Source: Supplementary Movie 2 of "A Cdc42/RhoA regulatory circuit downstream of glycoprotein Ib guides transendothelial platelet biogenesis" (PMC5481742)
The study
Megakaryocytes are large bone marrow cells that make platelets by extending protrusions (proplatelets) into marrow blood vessels called sinusoids. The authors use mice with altered Rho GTPases or altered platelet receptor GPIb to test what controls megakaryocyte position and platelet production.

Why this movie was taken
It is part of the live imaging of mice lacking RhoA in megakaryocytes and platelets (RhoA fl/fl Pf4-cre), for comparison with wild-type mice filmed separately. Single-panel intravital two-photon microscopy of skull bone marrow in an anaesthetised mouse. Green: injected anti-GPIX antibody (Alexa Fluor 488), labelling megakaryocytes and platelets. Red: injected tetramethylrhodamine dextran (2 MDa), showing the blood vessels. The printed clock runs from 00:00 to 55:00 min. A scale bar is drawn without a printed length; related stills in the paper use 50 µm, but its length in this movie is not stated.

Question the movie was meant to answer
How do RhoA-deficient megakaryocytes behave over time, in shape and in position relative to the marrow vessels?

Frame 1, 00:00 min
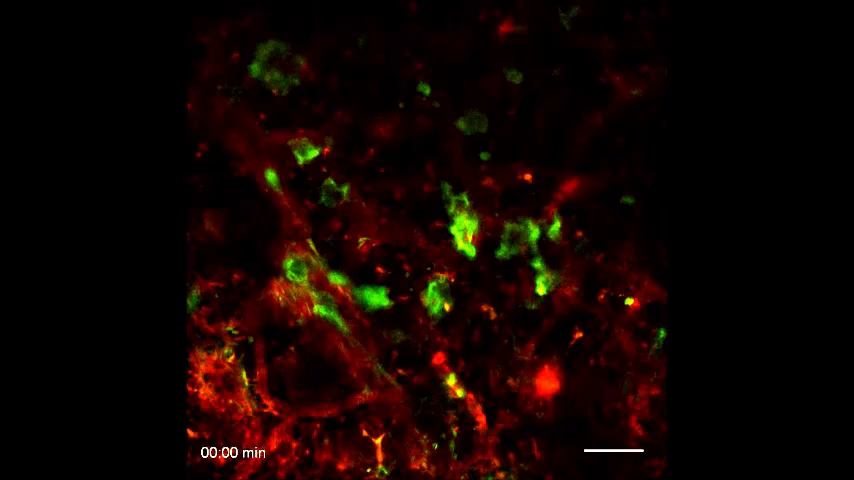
Megakaryocytes normally settle against the outer wall of marrow sinusoids and push proplatelets, or thicker protrusions, through the endothelium while the cell body stays in the marrow; in wild-type mouse femur most such extensions are thicker than 3 µm rather than fine threads (PMC6211653). This polarity depends on the cytoskeleton. In other work, RhoA drives actomyosin contraction through ROCK and myosin II, whereas Cdc42 supports membrane remodelling and podosomes. The movie asks what happens to shape and position when megakaryocytes lack RhoA, and whether cell bodies still stop at the vessel wall.

At the start, GPIX antibody marks megakaryocytes at varied positions. Some lie in the marrow space with lobed, ragged outlines, and one is drawn out from a bright body into a thinner, irregular extension. Others cluster at a branching, dextran-filled sinusoid: a rounded cell with GPIX at its rim appears to overlap the lumen, while elongated cells align with the vessel, and a blocky one abuts its edge. Fine GPIX streaks inside the vessel are probably platelets or fragments carried by flow during scanning. Dextran spots outside clear vessels may be small vessel segments or phagocytes that took up tracer.

One optical section cannot separate cells inside the lumen from cells pressed against its wall, and no movement can yet be inferred.

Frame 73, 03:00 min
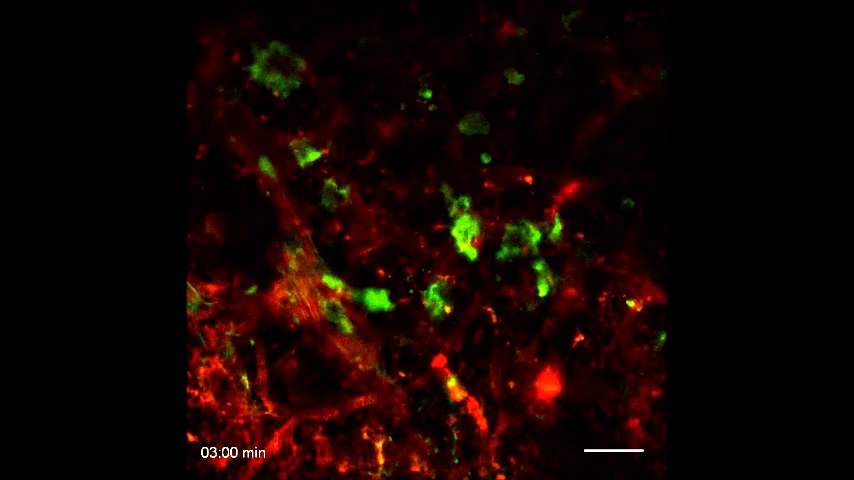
The megakaryocytes at the sinusoid prove far more mobile than those in the surrounding marrow. The rounded cell that overlapped the vessel junction shifts toward the narrower upper branch within about a minute, then its GPIX rim fades, leaving only faint patches by 03:00. Its gradual loss suggests that it slid or rolled out of the optical section, or partly broke up, rather than being swept off at once. The small elongated cell in that upper branch also creeps along the vessel, in the same direction.

The elongated cell at the junction stays, but its signal changes from a tapered streak to a hollow body with a bright tip, through reshaping or tilting. These cells are probably loosely held in or on the lumen, where flow could push them; weak actomyosin tension without RhoA might contribute, but this movie alone cannot show that. The blocky cell at the vessel edge and the ragged marrow megakaryocytes largely keep their places, so general tissue drift does not explain the movement.

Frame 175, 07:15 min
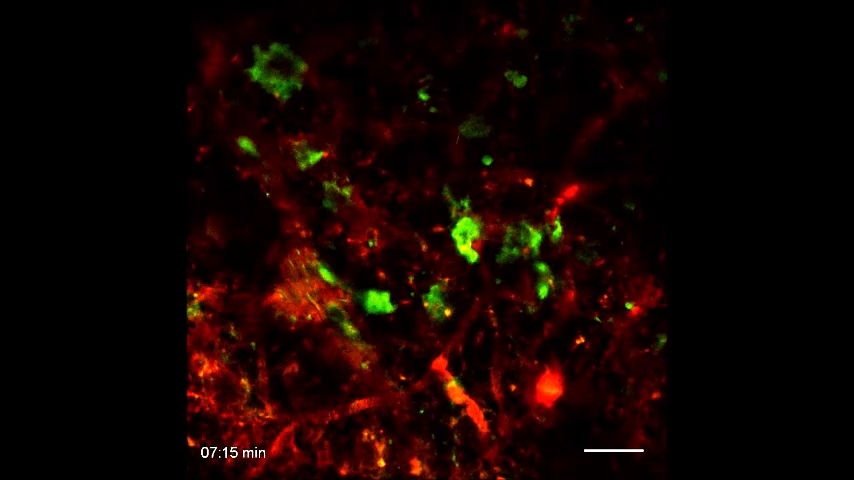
The sinusoid-associated cells keep shifting while the marrow megakaryocytes stay anchored. The small GPIX-positive cell in the narrower branch creeps farther from the junction by about two to three of its own widths, dimming near 05:00 and brightening again, so it probably dipped through the optical section. GPIX streaks still cross the junction, suggesting continuing flow. A free cell would be carried away within seconds, so this one is probably held back by wall contact or a tight fit, or crawls along the wall.

The bright elongated cell at the vessel edge first points toward the blocky megakaryocyte, then swings over a few minutes to lie along the wall, narrowing while a faint tail still points back. It could be a separate cell, or a protrusion of the blocky cell bent by flow. The hollow cell below keeps its place and its dark centre, while its rim dims, so mobility differs even between neighbours at one vessel. The rounded cell's last patches vanish abruptly by 03:30, as if a final hold gave way, although sinking out of plane would look the same. Without RhoA, weakened contractility might loosen wall anchorage, but the wild-type comparison is needed.

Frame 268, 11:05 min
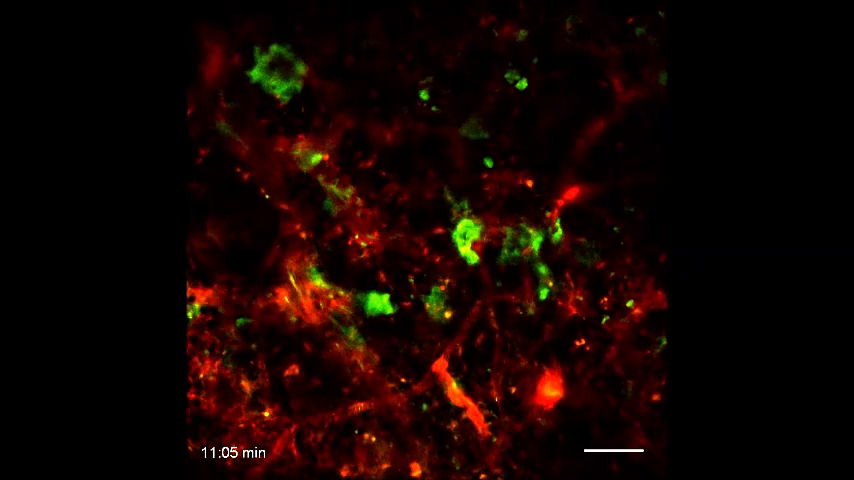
The sinusoid-associated cells keep moving, or losing their hold, at different times. The small GPIX-positive cell in the narrower branch creeps only slightly until 09:05, then fades sharply by 09:50; a faint, drawn-out streak remains farther from the junction. It either left the optical section or stretched along the wall; a slow-then-abrupt pattern would also fit intermittent adhesion.

The elongated wall cell holds its position until 09:50, then dims and blurs. GPIX streaks in the junction become thick and bright at 10:30, but similar streaks were prominent at 08:30 while this cell was intact, so its shedding into them is unproven. They more likely record waves of platelets or larger fragments in flow. The hollow cell loses its clear ring and becomes a diffuse patch with little net displacement.

The section itself is sliding slowly in depth: fine branching vessels emerge gradually among the ragged marrow megakaryocytes, which change outline slightly while keeping their positions. Gradual fading, as in the hollow cell, may therefore only mean that the plane now cuts another level of a still cell. Sideways creep along the vessel is firmer evidence of movement. Loss of cells from this plane does not establish their release into circulation.

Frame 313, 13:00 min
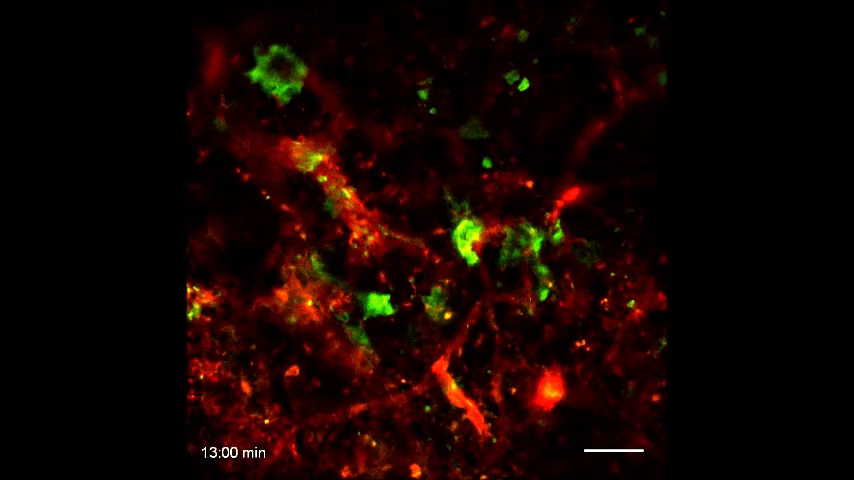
The GPIX-positive material in the sinusoids keeps turning over, while the blocky cell and the marrow megakaryocytes hold position. A small GPIX-positive body beside the junction creeps away from it from 11:05 to 11:45, elongates, and is gone by 12:05. It could be a proplatelet fragment or a small cell moving along a vessel. The elongated wall cell, still compact at 11:20, thins against the wall and is only a faint haze by 13:00, so it is flattening, leaving the slowly sliding plane or losing material.

GPIX streaks in the junction peak at 12:35, then nearly vanish. This again suggests pulses of platelets or fragments, with no visible source. From about 12:50 the separate sinusoid above brightens with dextran within seconds, gains streaks, and shows a fine side vessel by 13:00. The marrow megakaryocytes do not change with it, so this is probably a real surge of plasma and platelets through that vessel rather than a depth shift. GPIX-positive bodies along that sinusoid stay put, probably held at its wall.

The hollow cell regains a defined, elongated body, so its earlier blurring was more likely a change of level or tilt than disintegration.

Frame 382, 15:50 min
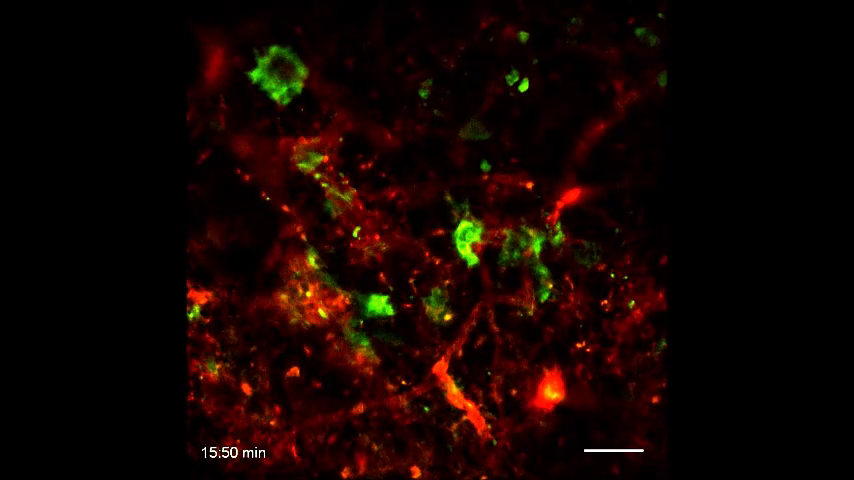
A dim GPIX-positive shape appears on the marrow side of the blocky megakaryocyte from about 14:00, below its level in the field and clear of the sinusoid, and by 15:50 its signal extends toward the hollow cell and the vessel. It is probably a second megakaryocyte lying mostly outside this plane and moving toward the wall, although the slow change of depth may also be bringing it into view. The blocky cell and the ring-like marrow megakaryocyte keep their place.

The upper sinusoid stays filled with dextran and GPIX streaks until about 13:50, then dims within seconds as its fine side vessel disappears. The junction's dextran hardly changes meanwhile, and marrow cells show no depth step, so plasma and platelets seem to surge through the upper channel without being diverted from the junction. Long GPIX streaks in the junction near 14:00 later shorten and thin out.

At the junction wall, the faint GPIX haze regains a compact, bright end from about 14:20 to 15:20, then weakens. This favours the elongated wall cell having dipped out of the plane rather than disintegrated, although a newly caught fragment is possible. A small curved GPIX-positive body appears in the upper sinusoid at 15:50, with no visible source.

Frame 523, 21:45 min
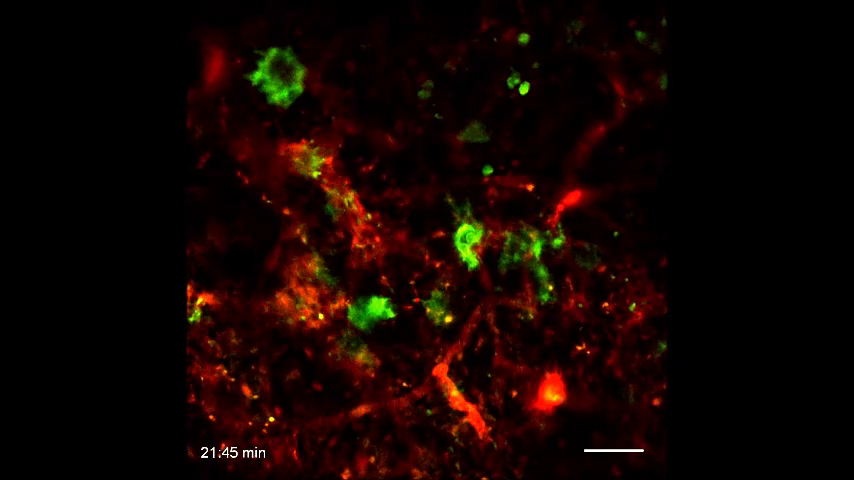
A second GPIX-positive megakaryocyte seems to travel around the blocky one toward the sinusoid. The dim shape on the marrow side brightens and extends toward the hollow cell by 17:20, slides beneath the blocky cell by about 18:20, and from 19:45 to 21:45 moves along that cell's vessel-facing edge to the junction wall. It looks like a lobe of the blocky cell once the two overlap, but its path began apart from it, and the blocky cell's bright far side does not move. Active crawling, or squeezing between marrow cells toward the vessel, would explain this progress over minutes; a broad protrusion of the blocky cell is the weaker alternative. Crossing of the wall is not yet visible.

The plane slips slowly in depth throughout and steps partly back at about 18:50–19:15, when marrow cells across the field change together. The hollow cell's oval outline returns at that moment and then fades again, so it reports depth, not tilting. The moving body's sideways path cannot be explained this way.

GPIX streaks come and go in both sinusoids, and the upper one refills with dextran by 21:45. The ring-like marrow megakaryocyte stays put.

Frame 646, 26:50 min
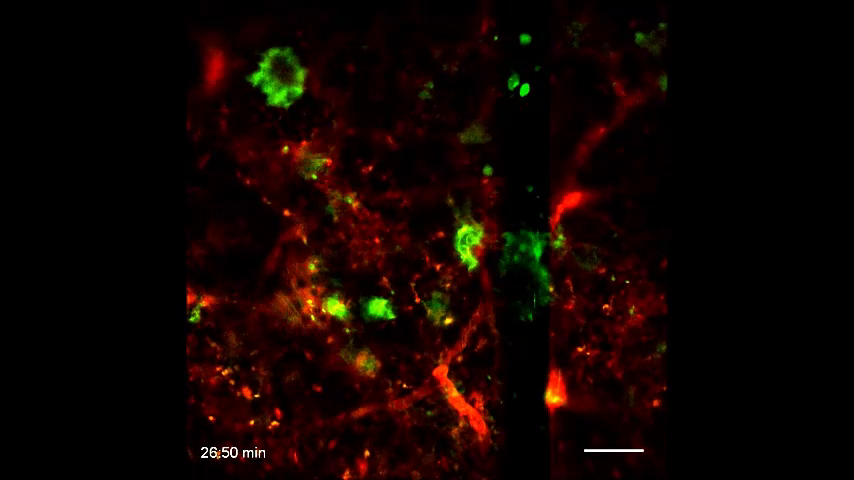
A large GPIX-positive body, probably a second megakaryocyte, moves from the blocky cell's edge onto the junction sinusoid. Its vessel-facing end brightens by 23:30, and by 24:20 it is a compact body whose rim still touches the blocky cell. The dim zone between them narrows and darkens until a clear gap opens by 26:10–26:50. Dextran signal over the body rises steadily from 21:45 onward, so it has passed from beside the vessel to a position in, above or below the lumen, a step expected if a whole cell is crossing the wall. The endothelium is unlabelled, so the crossing itself is not seen.

The blocky cell ends nearly as large as it was before the body arrived, although that body is almost its own size. A cell that had split off such a piece should have shrunk, so two cells fit better than one dividing its mass. A faint link points from the body toward the hollow cell around 24:40–26:00, perhaps a trailing process.

The upper sinusoid fills with dextran from about 23:05 to 24:30 while the marrow shows no depth change, another plasma surge. The other marrow megakaryocytes hold position; the dark strip at 26:50 is signal dropout, not vessel loss.

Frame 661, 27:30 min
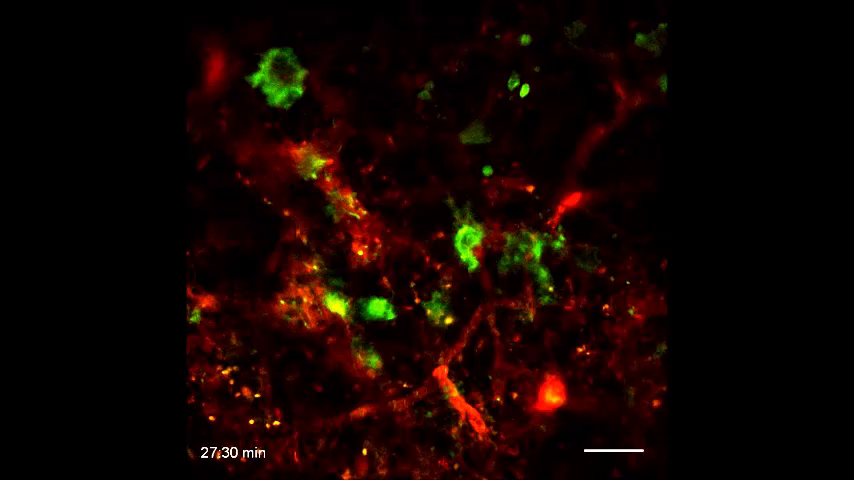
The large body beside the blocky megakaryocyte stays where it is, overlapping the junction sinusoid's edge, and the dark gap between the two persists. Platelets and fragments still streak through the adjoining sinusoid, so a freely released body should have been carried off within seconds. It is therefore probably held by wall contact, a tight fit or a thin tether outside this plane. A megakaryocyte part-way through the wall, gripped by the endothelium, would behave this way.

The upper sinusoid regains dextran and GPIX streaks by about 27:15, continuing its recurrent filling. In the last ten seconds marrow cells across the field change slightly together: the hollow cell regains GPIX signal and the ring-like megakaryocyte's dim centre narrows. This is a small step in depth, so the brightening at 27:30, including the upper channel's longer reach, does not report behaviour. The ragged megakaryocytes beside the finer vessels keep their positions, and the return of dextran in the lost strip confirms that those vessels were intact.

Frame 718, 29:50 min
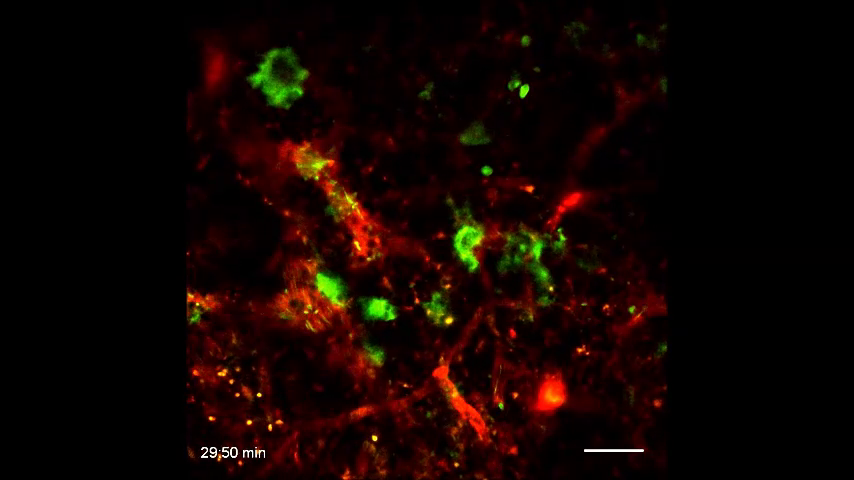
The large body beside the blocky megakaryocyte creeps along the junction wall instead of washing away. Between 27:30 and 28:15 it appears to lengthen parallel to the GPIX streaks, enlarge by about 40% and cover a spot where a dim GPIX patch already lay. Marrow cells across the field complete a small step in depth by 27:45, so much of this sudden growth is a fuller cut through the same cell rather than gained material. After that step its progress continues: from 28:15 to 29:50 it moves on by about a quarter of its length, away from the hollow cell, while the blocky cell stays fixed. Its overlap with dextran also shrinks, so it either displaces plasma or lies against the wall.

The body is now about a third larger than the blocky cell, across a wider gap, and the blocky cell is unchanged in size. It is therefore almost certainly a separate, whole or nearly whole megakaryocyte.

Platelets or fragments still streak past, while the upper sinusoid dims at 28:35 and refills by about 29:00, with little change in the junction. The ragged marrow megakaryocytes stay put.

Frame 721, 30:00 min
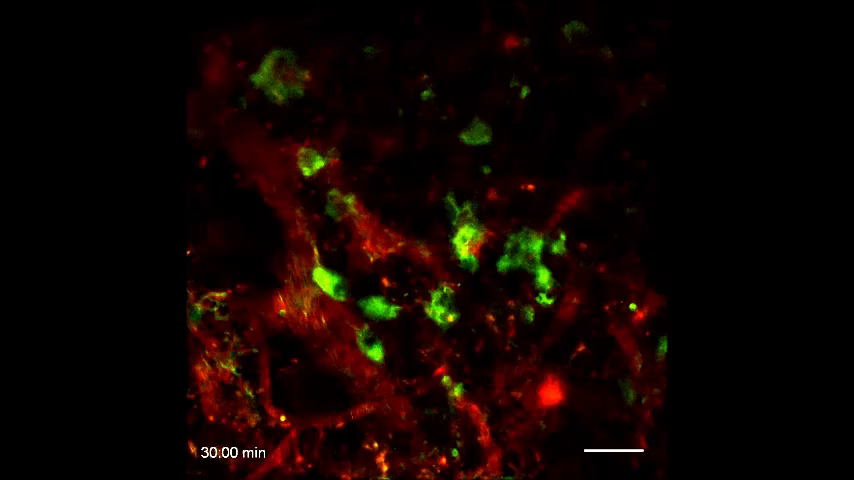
The imaging plane has been reset, close to its level at the start: within ten seconds fine vessels vanish, marrow megakaryocytes across the field change outline at once, and the channel leading away from the junction is seen broadly again. Cells do not remodel together that fast, so this shows structure rather than behaviour. The broad sinusoid is not new: it is the upper branch in which a smaller GPIX-positive cell crept away during the first ten minutes, now cut more fully.

At this depth, the large body beside the junction and the blocky megakaryocyte are still separated by a gap, which further favours two distinct cells, although a link at an unseen depth remains possible. The large body lies along the sinusoid wall, with a thin GPIX-positive strand running from its tip along the vessel, perhaps a proplatelet or adherent platelets. The hollow cell shows a complete rim around a dark centre, probably its nucleus, so it has stayed intact at the wall for half an hour. Platelets or fragments still streak through the junction.

The upper sinusoid's dextran dims with the reset, so its slow brightening earlier was partly depth, unlike its brief surges, which came without any change in the marrow cells.

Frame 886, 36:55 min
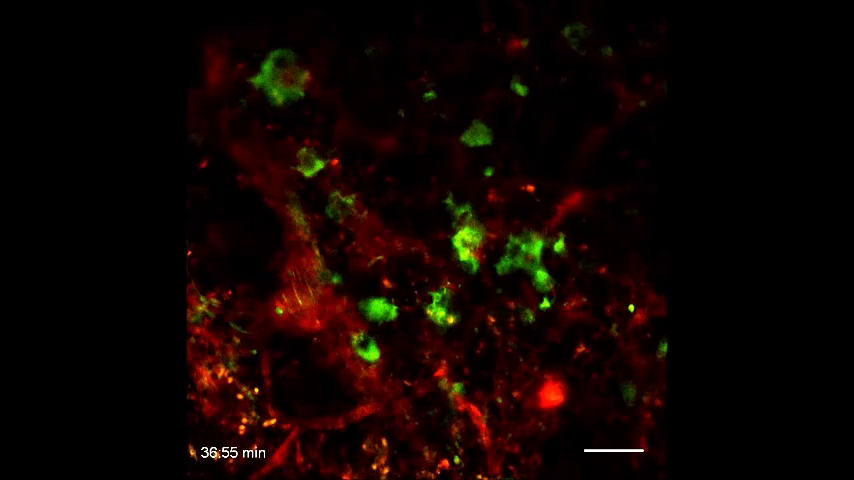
The large megakaryocyte beside the junction now moves into the broad sinusoid, drawn out along its wall. From 30:00 to 32:15 it lengthens and advances along the path of its thin strand, so that strand was probably its leading tip. By 33:25 it is a dimmer streak about one body length from its start, a pace of about 9 µm per minute if the bar is 50 µm, and from 34:40 only a faint GPIX band lines the channel. The blocky and hollow cells stay nearly still, so depth drift does not explain the advance. It follows the branch along which the smaller cell crept earlier, and in the same direction.

A small GPIX-positive knob stays at the wall as the body passes. A dim GPIX patch already lay at this spot before the body reached it, so the knob is more likely a separate wall-bound structure than a foot left behind.

This is the strongest sign so far of large-scale entry into a vessel without RhoA. Weak contractility is one explanation, but cultured RhoA-null megakaryocytes were stiffer, not softer, under aspiration (PMC3720647), so altered adhesion or guidance is as plausible. The body's fading could mean that it left the plane or thinned; release into circulation is not shown.

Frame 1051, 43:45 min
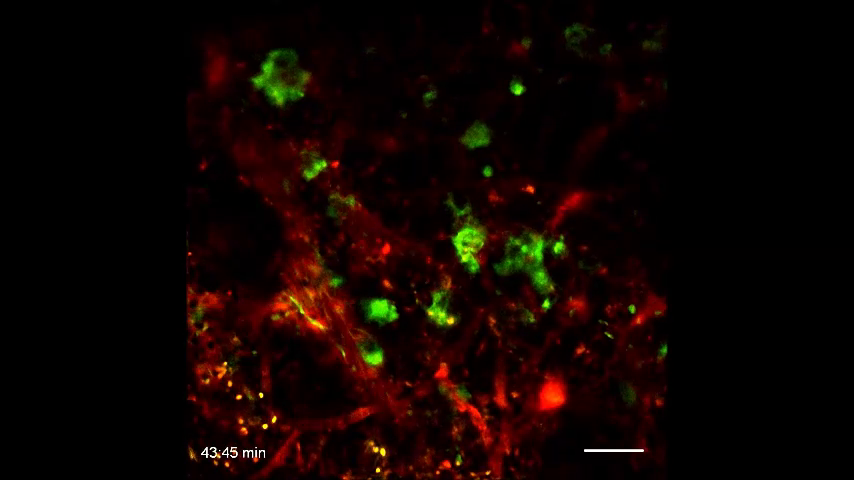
The large GPIX-positive body continues along the broad sinusoid and leaves the field, the clearest support so far for a megakaryocyte-sized piece travelling within a vessel. It reappears as a dim oval by about 37:30, connected in position with the faint band, becomes compact and bright by 39:10, and then quickens to about 29 µm per minute if the bar is 50 µm, roughly three times its earlier pace. From 41:00 it dims, turns and stretches, and a faint elongated body slides on to the edge of the field by about 42:15. Its earlier fading was therefore more likely a dip out of plane than fragmentation, assuming that this is the same body.

The quickening suggests that its hold loosened, letting flow carry it, though still far more slowly than the platelets streaking past, so wall contact probably persists. A small GPIX patch separates from its trailing end around 40:00 and stays behind on the path, a likely shed fragment. The knob at the junction also remains.

The hollow cell's junction-facing rim fades by 43:45 without the cell moving, which slow depth drift can explain. The blocky cell and the ragged marrow megakaryocytes stay put.

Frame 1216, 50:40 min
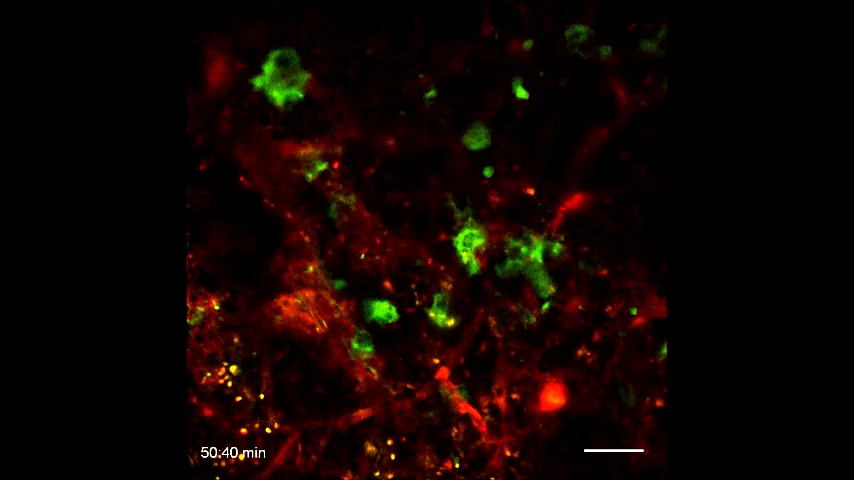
The hollow megakaryocyte is now the one on the move, shifting along the sinusoid wall toward the junction. Until about 48:45 it stays in place, with a bright end away from the junction. By 49:30 its dim junction-facing rim has broadened, and by 50:40 the whole cell has moved by roughly half its width, its GPIX signal spread over a rounder outline. A long hold followed by a quick shift fits a partly released attachment or active crawling, while rolling could contribute to the new shape. It moves in the same direction as the earlier bodies, probably downstream. It overlaps the dextran edge, but entry into the lumen is not established.

GPIX strands beside this cell at 47:10–48:25 are brief, so they are more likely passing platelets or fragments than a lasting proplatelet. The knob at the junction wall persists. The blocky and ragged marrow megakaryocytes remain fixed. A small marrow cell gains a second lobe, but the same pair was visible before the 30:00 reset, so the slow depth drift is uncovering it again rather than the cell remodelling. Mobility without RhoA therefore still varies from cell to cell.

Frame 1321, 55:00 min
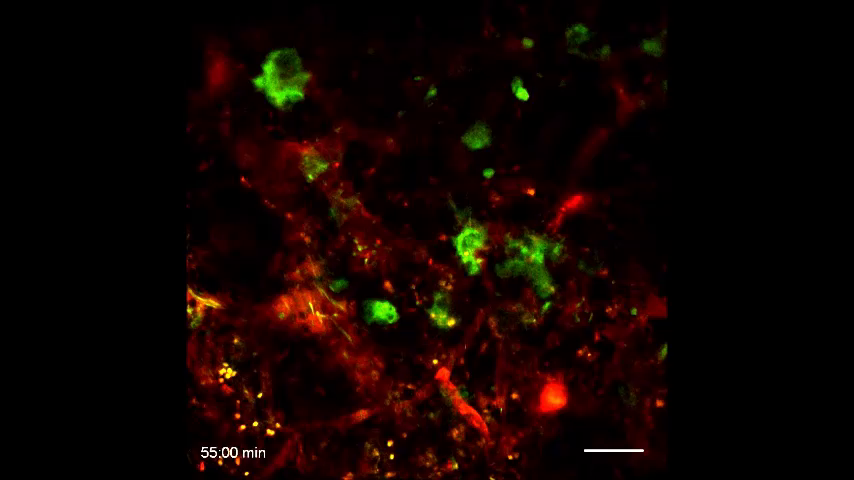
The hollow megakaryocyte breaks free and enters the stream, the clearest release of a whole cell in this movie. It edges toward the junction and turns compact by 51:25–51:30, then at 51:40 a bright, rounded body of the same size lies in the junction lumen, about one cell diameter onward, beside the flow streaks; at 51:45 it is gone and does not return. Its old site empties at the moment the body appears, so this is almost certainly the same cell. After creeping for minutes, it covers that distance within ten seconds and vanishes within the next five, as expected when the last attachments give way and flow takes it. Its fate beyond the junction is not seen.

The small knob and blocky cell beside it do not change at that moment, so no depth step explains the loss. Dextran and GPIX streaks afterwards run through or beside its former site, so it had lain in or against an open lumen.

No lasting tether or burst of fragments marks its departure, favouring loss of a whole cell over proplatelet shedding. The ragged marrow megakaryocytes stay fixed to the end. Mobility without RhoA is therefore concentrated at the sinusoid; linking it to RhoA still needs the wild-type comparison.

